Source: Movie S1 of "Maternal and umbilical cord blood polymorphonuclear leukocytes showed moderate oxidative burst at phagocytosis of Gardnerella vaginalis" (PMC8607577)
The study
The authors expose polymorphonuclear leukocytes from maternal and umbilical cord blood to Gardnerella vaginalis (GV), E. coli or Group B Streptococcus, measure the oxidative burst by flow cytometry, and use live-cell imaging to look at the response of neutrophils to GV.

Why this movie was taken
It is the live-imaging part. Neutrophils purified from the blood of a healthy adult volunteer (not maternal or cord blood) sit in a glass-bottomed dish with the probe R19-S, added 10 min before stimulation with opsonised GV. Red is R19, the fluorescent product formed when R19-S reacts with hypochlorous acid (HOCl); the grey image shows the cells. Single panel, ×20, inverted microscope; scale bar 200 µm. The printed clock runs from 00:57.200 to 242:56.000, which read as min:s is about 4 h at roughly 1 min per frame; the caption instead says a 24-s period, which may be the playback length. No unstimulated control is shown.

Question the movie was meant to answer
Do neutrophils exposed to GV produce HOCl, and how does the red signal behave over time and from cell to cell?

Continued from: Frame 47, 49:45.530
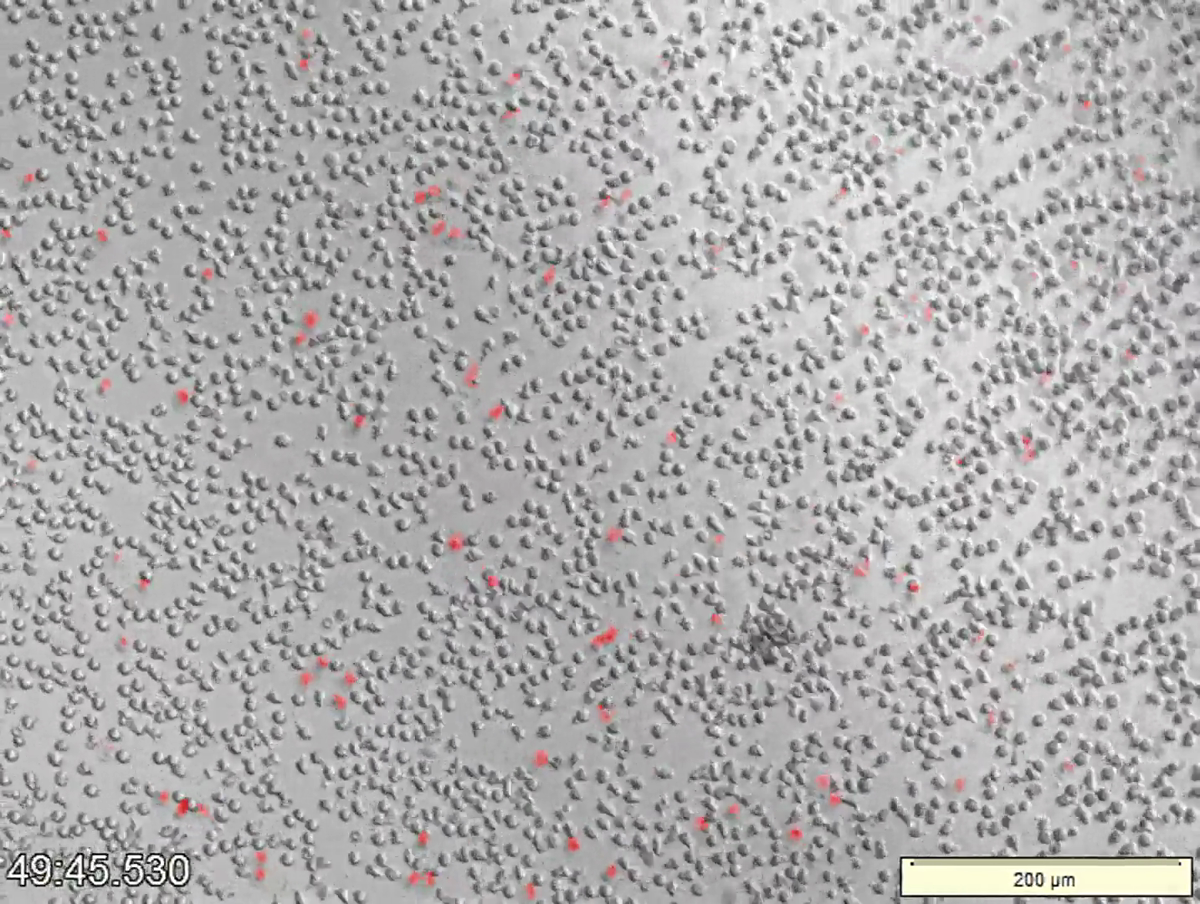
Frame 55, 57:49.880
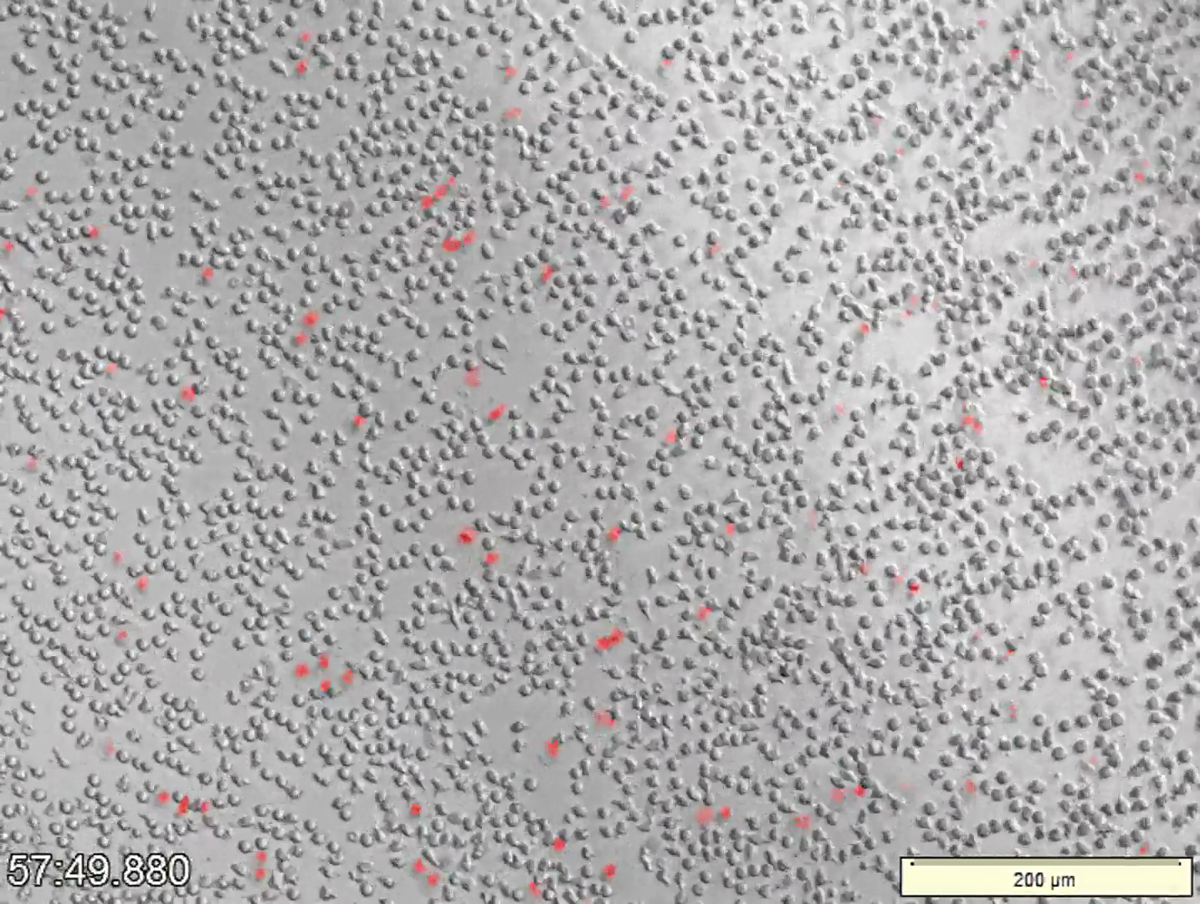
The neutrophil aggregate has now come apart, and its former site stays without clear R19. Its cells spread outward from about 52 minutes, and by 57:49 only a loosely crowded patch remains. This supports the small, self-limiting swarm reading: the cells disengaged rather than staying fused in a clump, probably because the attractant faded.

Two slower trends run through the whole population. Neutrophil movement, about 7–8 µm per minute for most of the first 50 minutes, has slowed to about 5, so the cells are losing polarity or traction. R19 has reached about 80 spots and nearly three times the starting signal. Low in the field, another flattened, pale cell shows its first faint R19 from about 53 minutes.

Beside the right-hand clearing, neutrophils gather and loosen within minutes around several positives, most clearly in two groups at 56:46. Damaged positives might attract them, but chance crowding is equally possible. Two positives at the edge of one group brighten with it and fade as it loosens, which suggests focus or overlap. Another, nearly stationary, brightens by 50:47 and largely stays so, a better candidate for new HOCl product. The positive patch I noted earlier moves a further 40 µm or so, as a living cell migrating or being carried.

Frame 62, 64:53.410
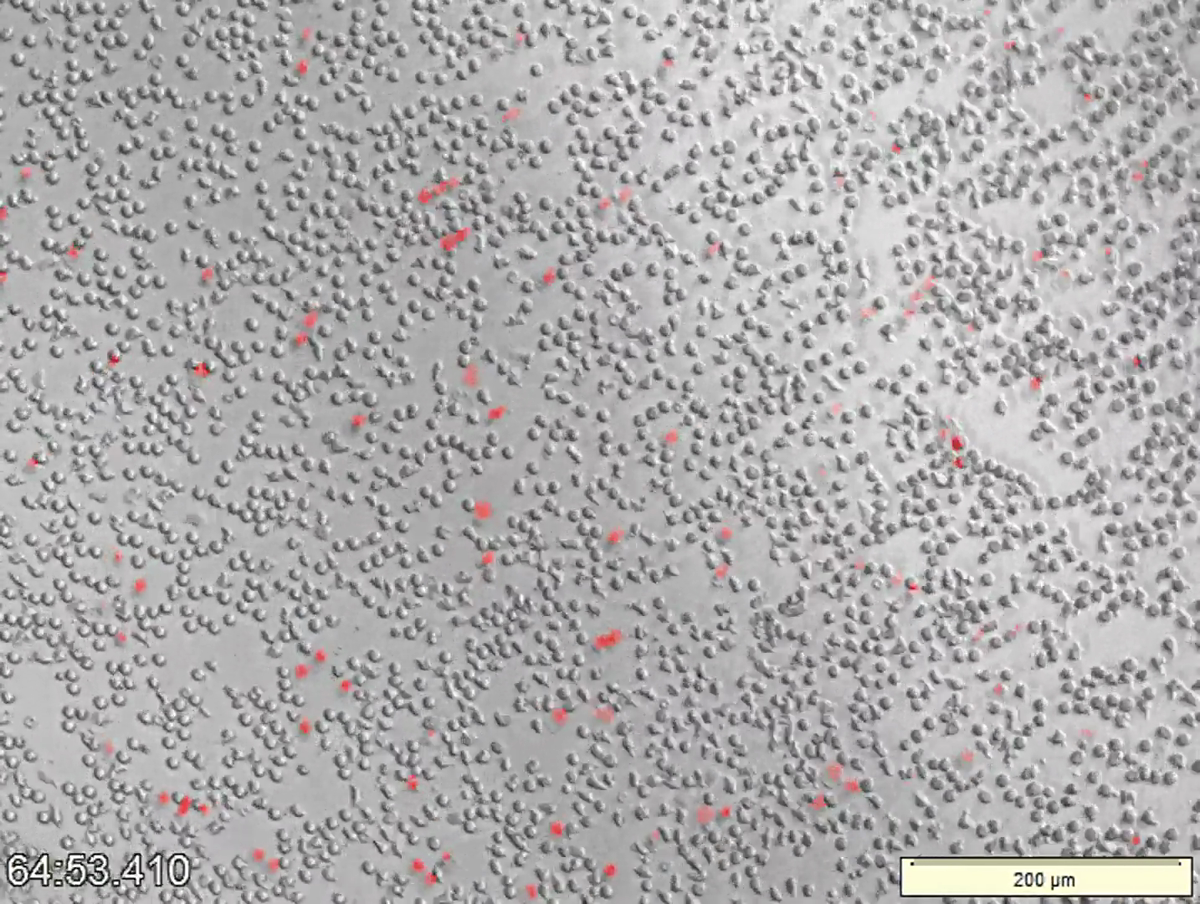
HOCl product is still accumulating at about 65 minutes, with almost 90 R19 spots and three times the starting signal, while the neutrophils slow further to about 4 µm per minute. Low in the field, a cell that turned pale and flat by about 56 minutes gains R19 from 61 minutes and keeps it. This is now a recurring order: flat and pale first, positive minutes later, and still thereafter.

Most positives hardly move, but about a dozen travel more than 10 µm, and all but a stray few go the same way, toward the top of the field. The negative population also shows a slight net shift that way. A shared heading suggests loosely attached bodies being carried by fluid or by the crowd, rather than independent crawling; firmly attached positives stay behind. One exception, in a group of four low on the left, leaves between about 59 and 62 minutes in the opposite direction, roughly 30 µm from its companions.

Beside the right-hand clearing, the positive patch turns back and closes on the nearly stationary positive after about 63 minutes, becoming compact and brighter. Contraction or overlap could concentrate existing dye. Neutrophils line the clearing's lower edge; the old swarm site has not regrouped.

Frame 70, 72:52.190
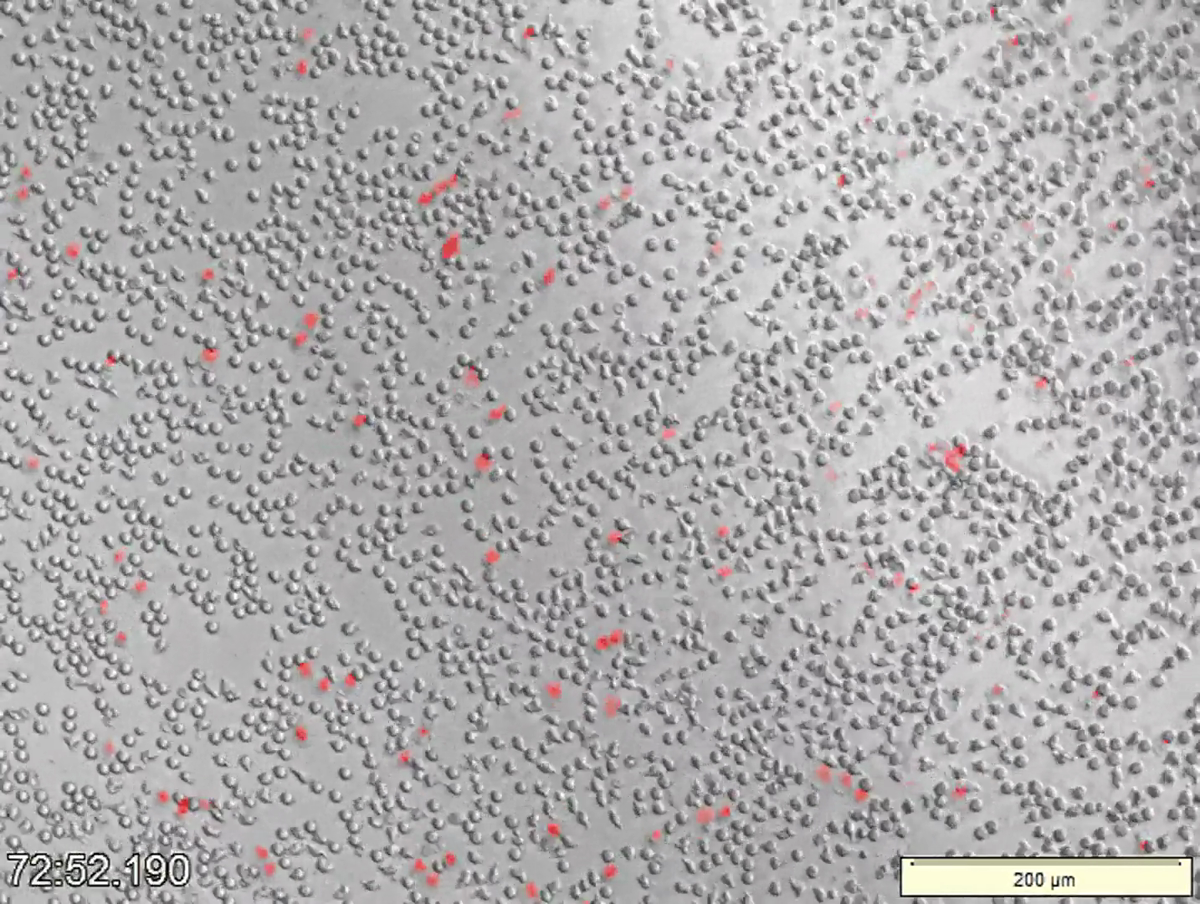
R19 has climbed for more than an hour: at about 73 minutes roughly 90 spots, some 4% of cells, carry more than three times the starting signal. The gain is made one cell at a time, partly by new sites and partly by fixed positives brightening in place. For comparison, unstimulated human neutrophils in another study went from about 2% to 4% dead or NET-releasing cells over three hours [PMC5423591], so a minority of this size need not reflect *Gardnerella*.

The negative neutrophils are becoming rounder and move only about 4 µm per minute, half their early pace. Beside the right-hand clearing they pack against the positive patch from about 70 minutes in a dense wedge tapering toward it. Attraction to damaged cells is plausible, but cells advancing along the clearing's edge could also crowd there. The patch stretches by 65:49 and is compact again at 72:52, and total R19 over it and its neighbour has grown by about a third, more than rearrangement alone would give.

A centrally placed positive travels about 30 µm in one direction while another just below it barely moves; most travellers again share that heading, which favours carriage. Above the clearing, a faint spot brightens by 67:49 and stays bright, a candidate for new product.

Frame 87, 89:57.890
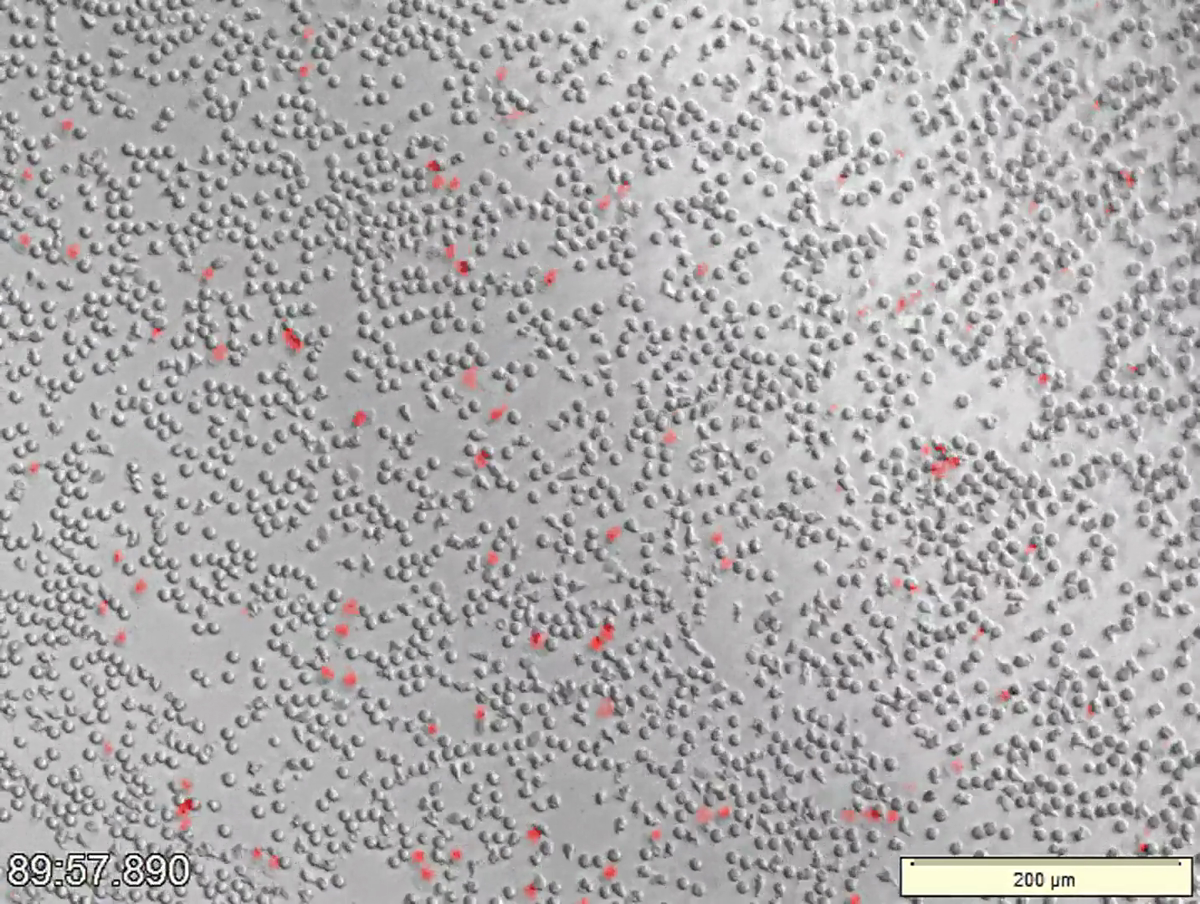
The hour-long rise in HOCl product has largely stopped: at 90 minutes R19 spots still number about 90 and the summed signal is within a few per cent of that at 73 minutes. The probe may be exhausted, production in the pale cells may have ended, or loss may balance gain. Neutrophil movement has slowed to about 3.5 µm per minute, and more cells are round, so both activities are running down together.

Some positives travel far. In the low-left group a close pair and a third cell move roughly 40 µm toward the upper right, the pair as one unit that speeds up after about 79 minutes, while a neighbour hardly moves. On the upper left, another covers about 50 µm. These are smooth pale bodies without a visible leading edge, and most of the longer moves share the upward heading, so carriage of loosely attached cells is at least as likely as crawling.

Beside the right-hand clearing, the wedge loosens by about 79 minutes and leaves a broad crowd below the positive patch, which brightens and holds its place. At the crowd's lower right edge, a spot absent at 78 minutes appears by 83–85 and strengthens steadily in place to 90, a good candidate for new product.

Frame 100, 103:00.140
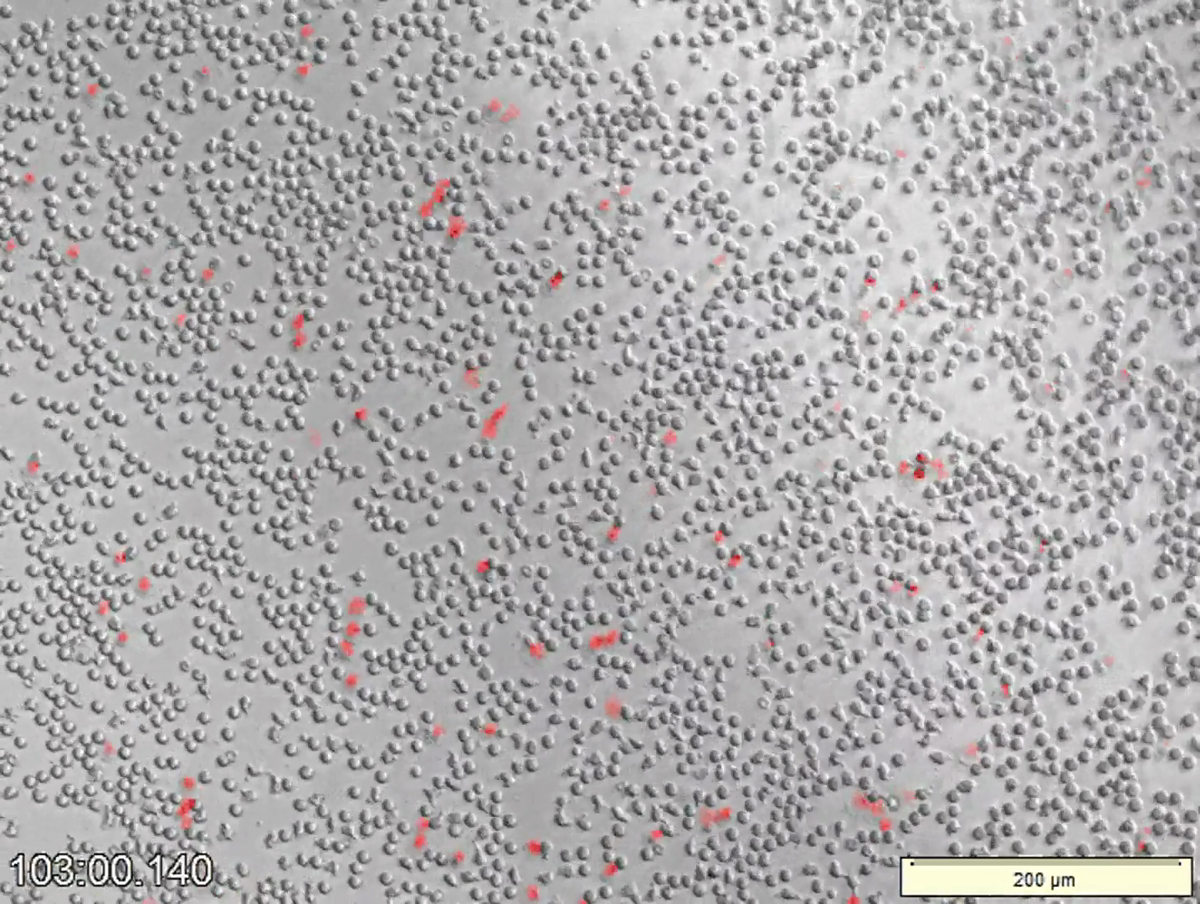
R19 product is on a plateau at 103 minutes, with about 90 positive spots, but the positives are being rearranged. In the upper centre, two groups close most of a roughly 60 µm gap. Farther down, one positive travels about 25 µm by 96 minutes, meets another and stays with it as an elongated patch; in the low-left group, one joins the pair above it to form a line. Many other positives hold position.

Activated neutrophils can stick through β2 integrins, but passive transport is a strong alternative here. Two faint, diffuse R19 bodies travel about 130 and 80 µm along nearly parallel, almost straight paths toward the upper right, at about 6–10 µm per minute, far faster than their neighbours, now at about 3. Smooth, parallel motion suggests lightly attached remnants pushed by fluid or the crowd. Firmly attached positives do not follow, so a fixed field does not exclude such drift. The larger patches can arise from regrouping without new HOCl.

The crowd below the right-hand clearing loosens further. The candidate at its lower right edge stays bright until about 99 minutes and is dimmer at 103, as are two positives right of the clearing; focus probably contributes.

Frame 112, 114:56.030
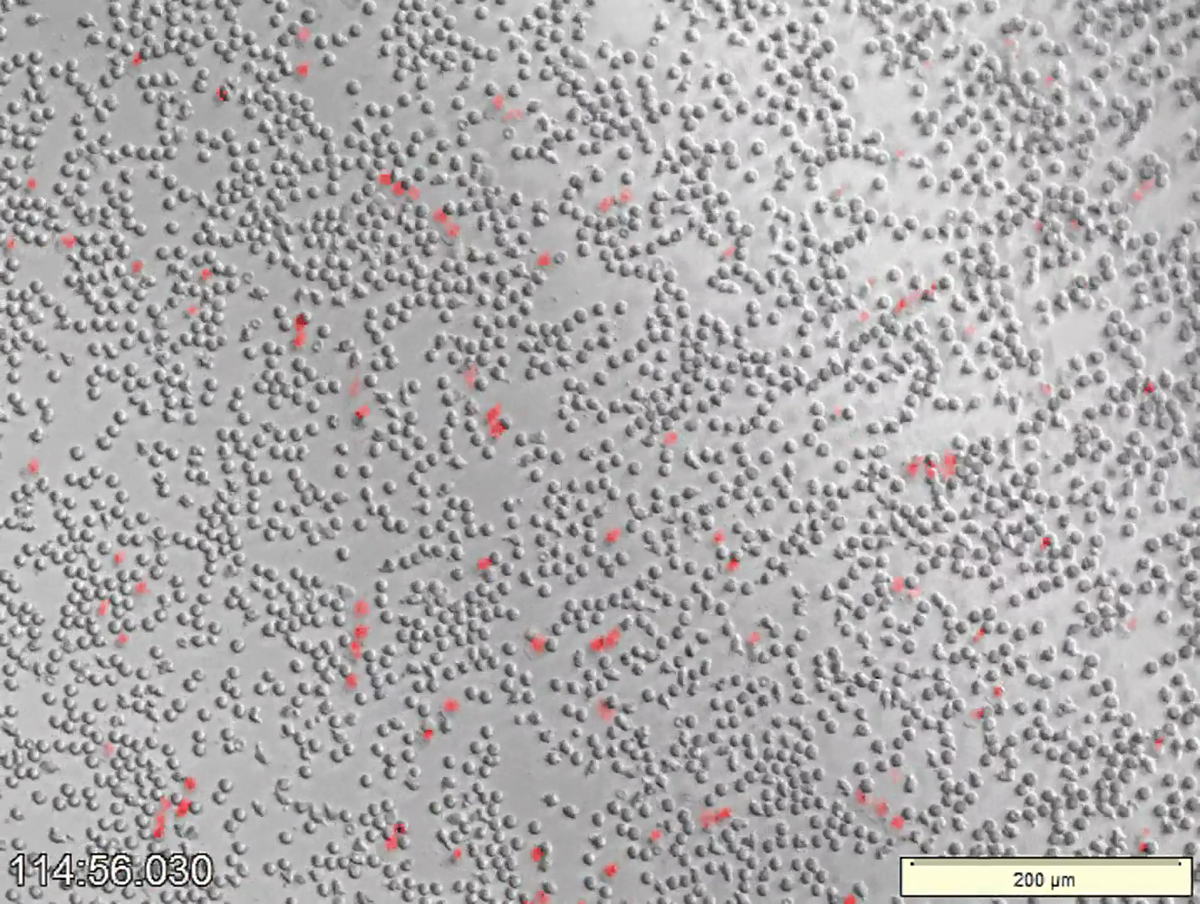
Contacts between R19-positive cells are forming and breaking, while the plateau in HOCl product holds at about 115 minutes, with some 90 spots. In the upper centre, the two groups that had nearly met separate by about 105–107 minutes, and the upper one then moves roughly 30 µm away and strings out into a chain. Toward the lower right, one positive steadily closes a gap to another from about 50 to 20 µm, and the low-left line stays joined. This weakens clustering by lasting adhesion: bodies carried or crawling across each other's paths, with only some holding on, explains it as well.

The negative neutrophils are now mostly round, shift about 3 µm per minute and touch their neighbours more often, so they are gathering into small packed groups as motility fades.

At the lower right edge of the crowd below the clearing, the spot that was dimmer at 103 minutes is bright again by 107 and stays so. A change of focus or overlap is likelier than renewed HOCl production, though added product is possible. The patch above it stretches sideways but holds its place, and its negative neighbours remain R19-negative despite prolonged proximity: product does not spread by contact.

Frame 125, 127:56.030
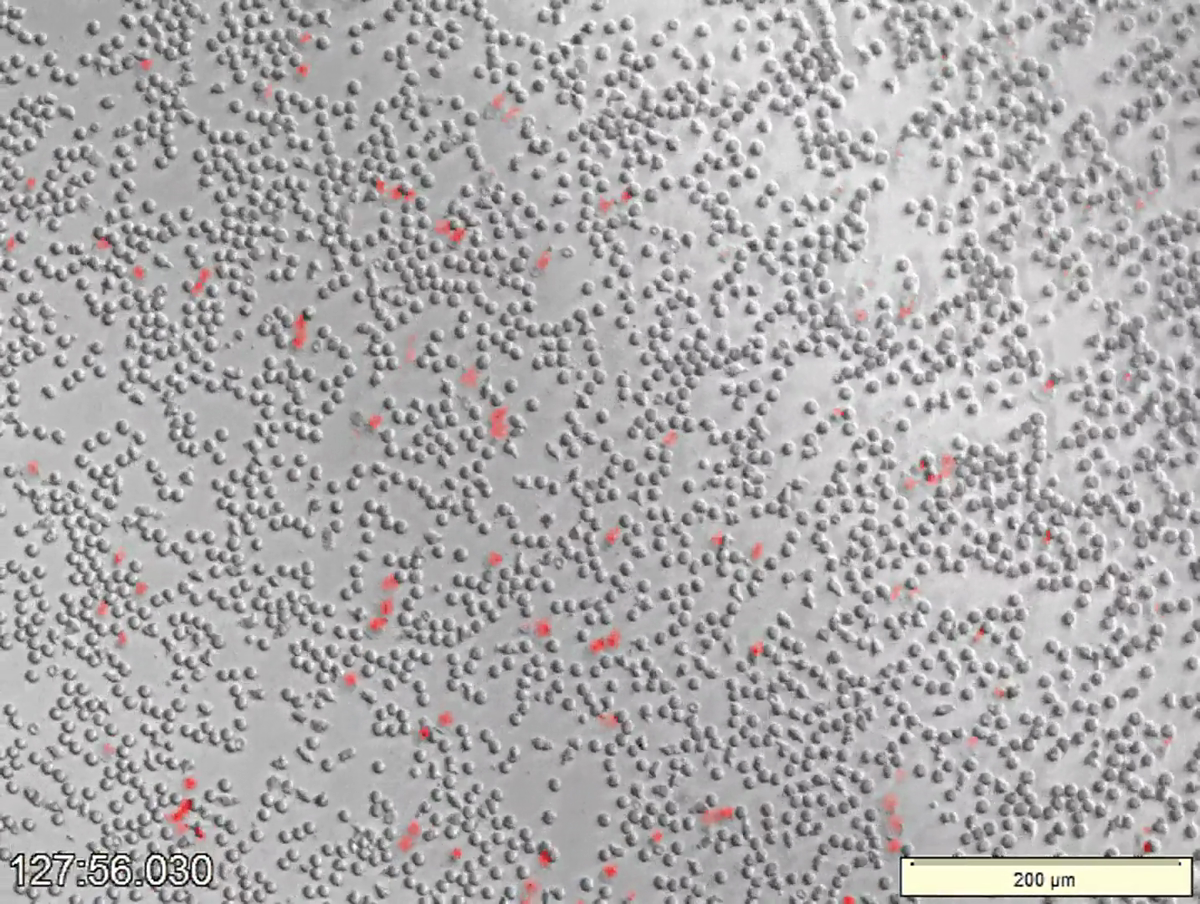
R19-positive cells are again both joining and parting at about 128 minutes, with the total steady at about 90 spots. On the left, one positive moves up to another over the interval, closing a roughly 30 µm gap until they form one elongated patch. The low-left line, by contrast, has broken: its upper cells shift about 20 µm toward the upper right, leaving the lowest behind, so that contact was temporary. Another pair left of centre also separates.

Most positives that travel at all, about one in six, head up and to the right, while the rest stay within a few micrometres. Negative neutrophils, now moving about 2 µm per minute, show a weaker net shift in the same direction. A common heading with very different distances is what loosely and firmly attached bodies would do in a slow current, so it does not demonstrate independent crawling, although some carriers could still be alive.

Low on the right, three scattered positives line up into a chain by about 119 minutes and hold it. Beside the clearing, the patch stays put and its neighbours remain R19-negative. One faint spot right of centre looks brighter by 127:56, but focus could explain it, so new HOCl product there remains unproven.

